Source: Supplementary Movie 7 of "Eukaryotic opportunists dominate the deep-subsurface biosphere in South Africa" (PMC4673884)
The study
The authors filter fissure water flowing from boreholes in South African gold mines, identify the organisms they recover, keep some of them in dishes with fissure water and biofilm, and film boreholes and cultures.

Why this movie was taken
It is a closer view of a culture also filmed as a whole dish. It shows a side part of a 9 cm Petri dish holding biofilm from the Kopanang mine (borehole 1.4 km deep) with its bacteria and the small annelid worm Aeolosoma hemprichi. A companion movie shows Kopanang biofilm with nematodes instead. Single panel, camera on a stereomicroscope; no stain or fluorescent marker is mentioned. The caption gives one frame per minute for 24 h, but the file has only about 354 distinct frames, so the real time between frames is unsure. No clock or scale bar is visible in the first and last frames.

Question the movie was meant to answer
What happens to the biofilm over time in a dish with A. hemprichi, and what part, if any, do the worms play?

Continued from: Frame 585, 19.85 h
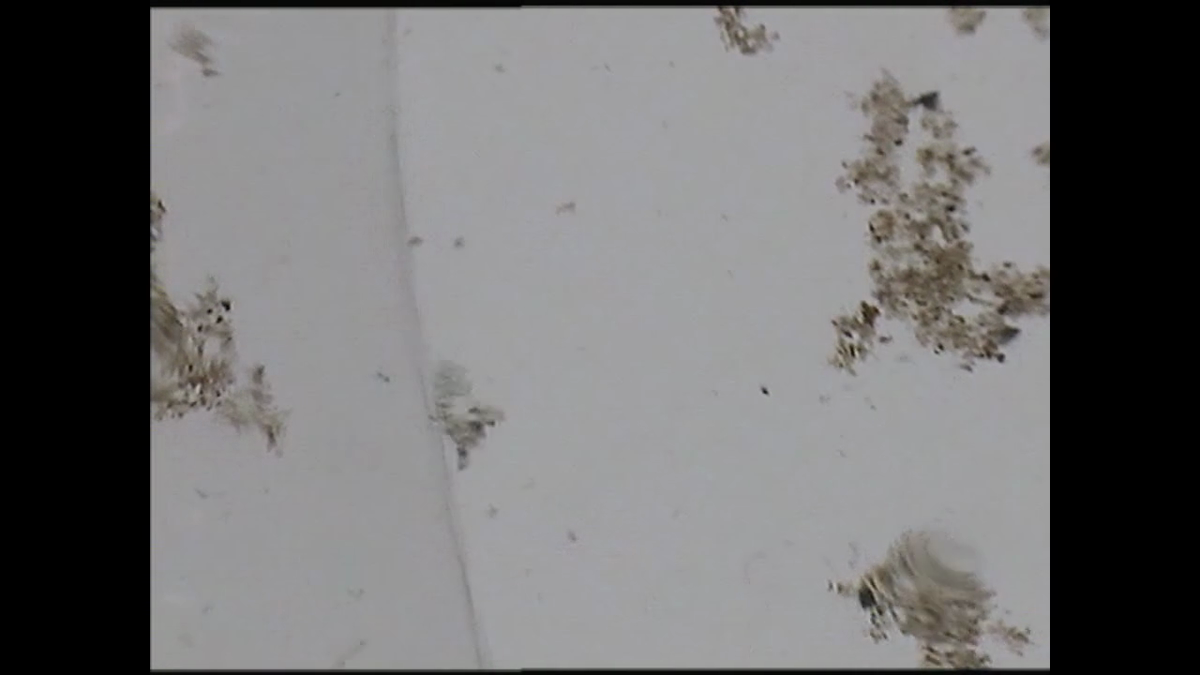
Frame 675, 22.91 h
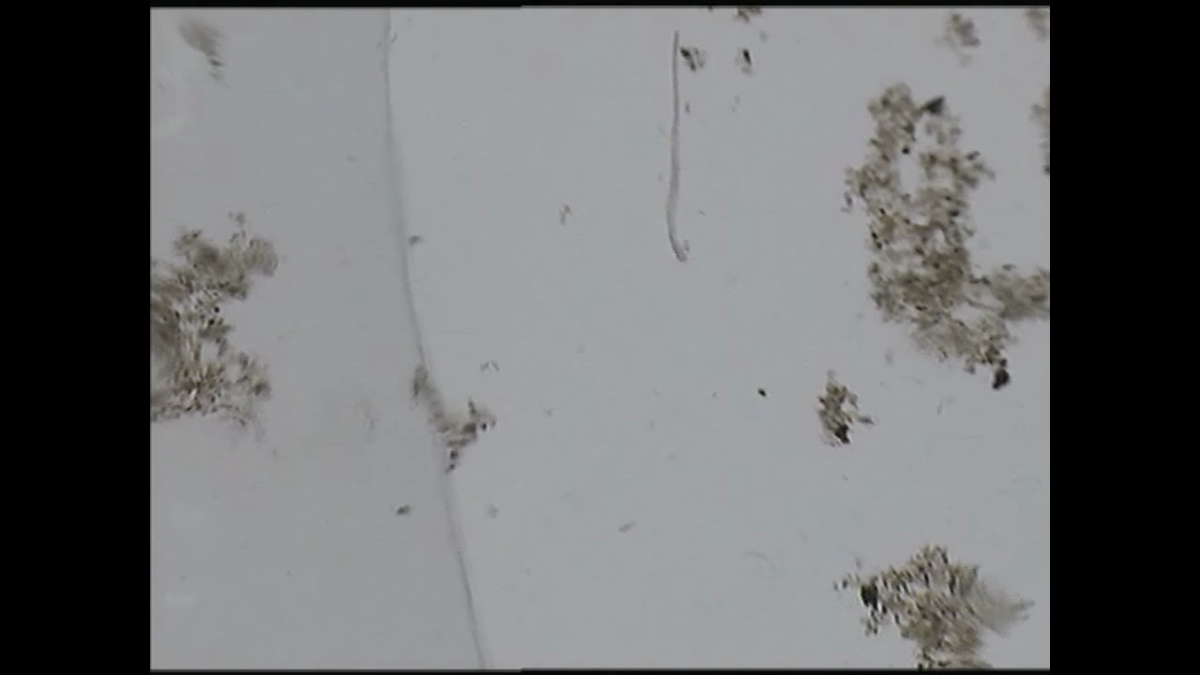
The worms keep breaking weak joins and reworking clumps, in brief bouts separated by long pauses. A worm projects from the grain-bearing floc at 19.99 h as its dark end draws away from the right clump; at 20.33 h a worm runs through the floc, which is now clear of the clump, and by 20.40 h it has turned so that the dark end points away. It then rests to 22.91 h while nearby floor grains stay put. Here a worm is caught doing the removing. The uppermost clump leaves only grainy scraps by 21.21 h, probably export.

A second bout falls between 21.96 and 22.40 h. A dark grain swings beneath the right clump by 22.03 h, just after a worm lay along that clump. The left clump gains an upper lobe by 22.10 h, by unfolding or import, with a worm projecting. A worm then touches the wall-line floc at 22.16 h and stays in contact to 22.30 h, and the floc is drawn out by 22.37 h. Contact as well as timing implicates worms.

A disc covers the right clump at 19.92 h with a worm's end projecting from it, and the matrix texture is back at 19.99 h, which favours a worm turning inside pliable matrix. The lower-right clump shows similar smears until 20.74 h and again at 21.62 h. At 22.91 h one long worm is stretched across the floor with one end at a small dark-grained floc; feeding remains unseen.

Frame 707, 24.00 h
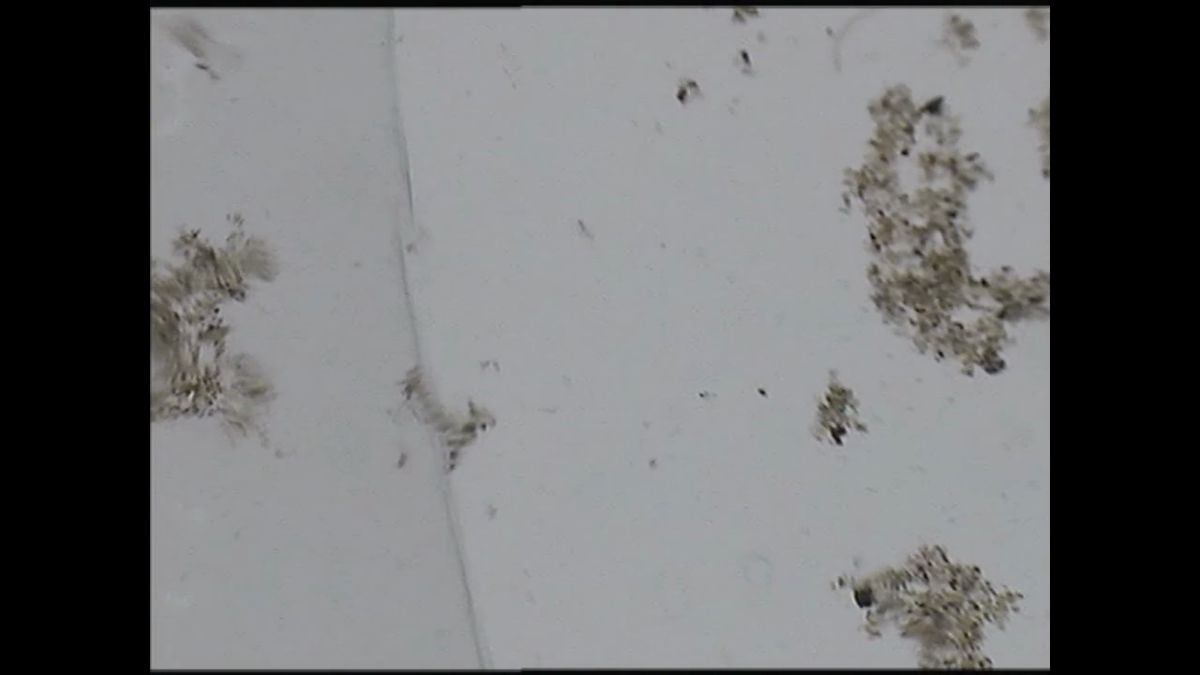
The worms are probably now giving only brief, local tugs to biofilm that has otherwise settled. The long worm had been lying with one end against a small dark-grained floc; by 22.98 h it has gone and the floc has shifted along where its body lay, while the neighbouring grain stays put. That fits dragging. A particle also moves up beside the wall-line floc by 23.25 h.

The lower-right clump's grain-bearing end smears at 22.98 and 23.25 h while the rest stays sharp, then settles slightly displaced. The left clump's lower edge smears at 23.32 h, just after a faint worm-like body lay in front of it, and its upper lobe does the same at 23.66 h with no worm visible. These are pliable parts moving on anchored bases.

The right clump only tucks in its lower dark grain. Across the day, local worm transport explains the gathering, tearing and export better than growth or uniform flow. Feeding was never shown, and this view has no worm-free control, though flocs were repeatedly seen moving with a worm attached.

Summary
This culture behaves as sticky bacterial biofilm continually carried about and remodelled, very probably by *Aeolosoma hemprichi*. At 0 h about 150 separate flocs lay scattered over the floor; by 4.01 h there were about 56 and by 8.09 h about 40. The three largest clumps held about 16%, 45% and 63% of visible biofilm at these times. Total biofilm area showed no sustained rise or fall, so the change is redistribution. Flocs joined within minutes, too fast for bacterial growth, so existing matrix was being moved and was adhering on contact. The worms' cilia, body movements and perhaps mucus could supply force and glue, but none of these was resolved.

Tearing and export opposed gathering: a two-lobed clump necked and parted by 2.86 h and its lower mass travelled out of view by 3.13 h; a worm-laden clump left by 4.62 h and a large wall clump by 11.35 h. Two large clumps touched and parted at 4.90 h, joined at 5.24 h, and stayed joined though repeatedly folded and stretched. Frame-to-frame change fell about threefold to fourfold after about 11 h, and later change came in bouts between pauses. By 24 h a few clumps remained, still pliable.

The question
Largely answered. Scattered biofilm gathers into fewer, larger clumps (compare 0.00, 4.01 and 8.09 h), which are then reshaped, sometimes torn and sometimes exported. The worms do the moving: flocs cross the floor with a worm on them at 4.28–4.35 and 9.99–10.54 h, a free clump is tethered by a worm to the right clump at 7.68 h and is part of it by 7.75 h, and a floc is taken out to another and back at 12.51–12.78 h. Neighbouring grains stay put, which argues against flow.

The companion whole-dish movies support this. With *A. hemprichi*, countable pieces fall from about 450 once settled to about 230, their median area more than doubles, and the arrangement is lost, levelling off about 60% of the way through. With nematodes, about 50 pieces keep number, size and place. That dish holds roughly a tenth as much biofilm, so it is an imperfect control, and no worm-free dish is shown. Settling and drift may contribute; ingestion was never resolved.

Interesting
Biofilm joins differ in durability. The 5.24 h union persisted to 24 h, whereas a piece joined at 7.75 h was separate from 9.52 h, remained beside the clump, was handled by a worm at 17.75–17.88 h and taken clear by 20.33 h with a worm through it. Contact area or matrix ageing might set strength. Pull apart joins of known age and area, with and without matrix-digesting enzymes.

Discs of concentric smearing repeatedly cover part of a clump for one frame, after which its texture is nearly restored; a worm runs into or out of the disc at 10.95 and 19.92 h. Worms may turn inside the matrix, which twists and recoils elastically. Confidence is moderate, since a body moving over the clump is not excluded and some discs lasted hours; film one clump at video rate and higher magnification.

Worm contact often fails to move a clump. The lower-right clump resisted at 3.94 h, then had travelled by 4.35 h after worms reached it, and several protruded from it at 4.42 h. Combined force or better grip could matter; vary worm number and track individuals.

Gathering is fastest early. Large clumps may resist transport, or worms may settle inside them, tire or leave. Confidence is moderate, because the field is open and its timing uncertain. Count worms across the whole dish, then add fresh loose flocs late.

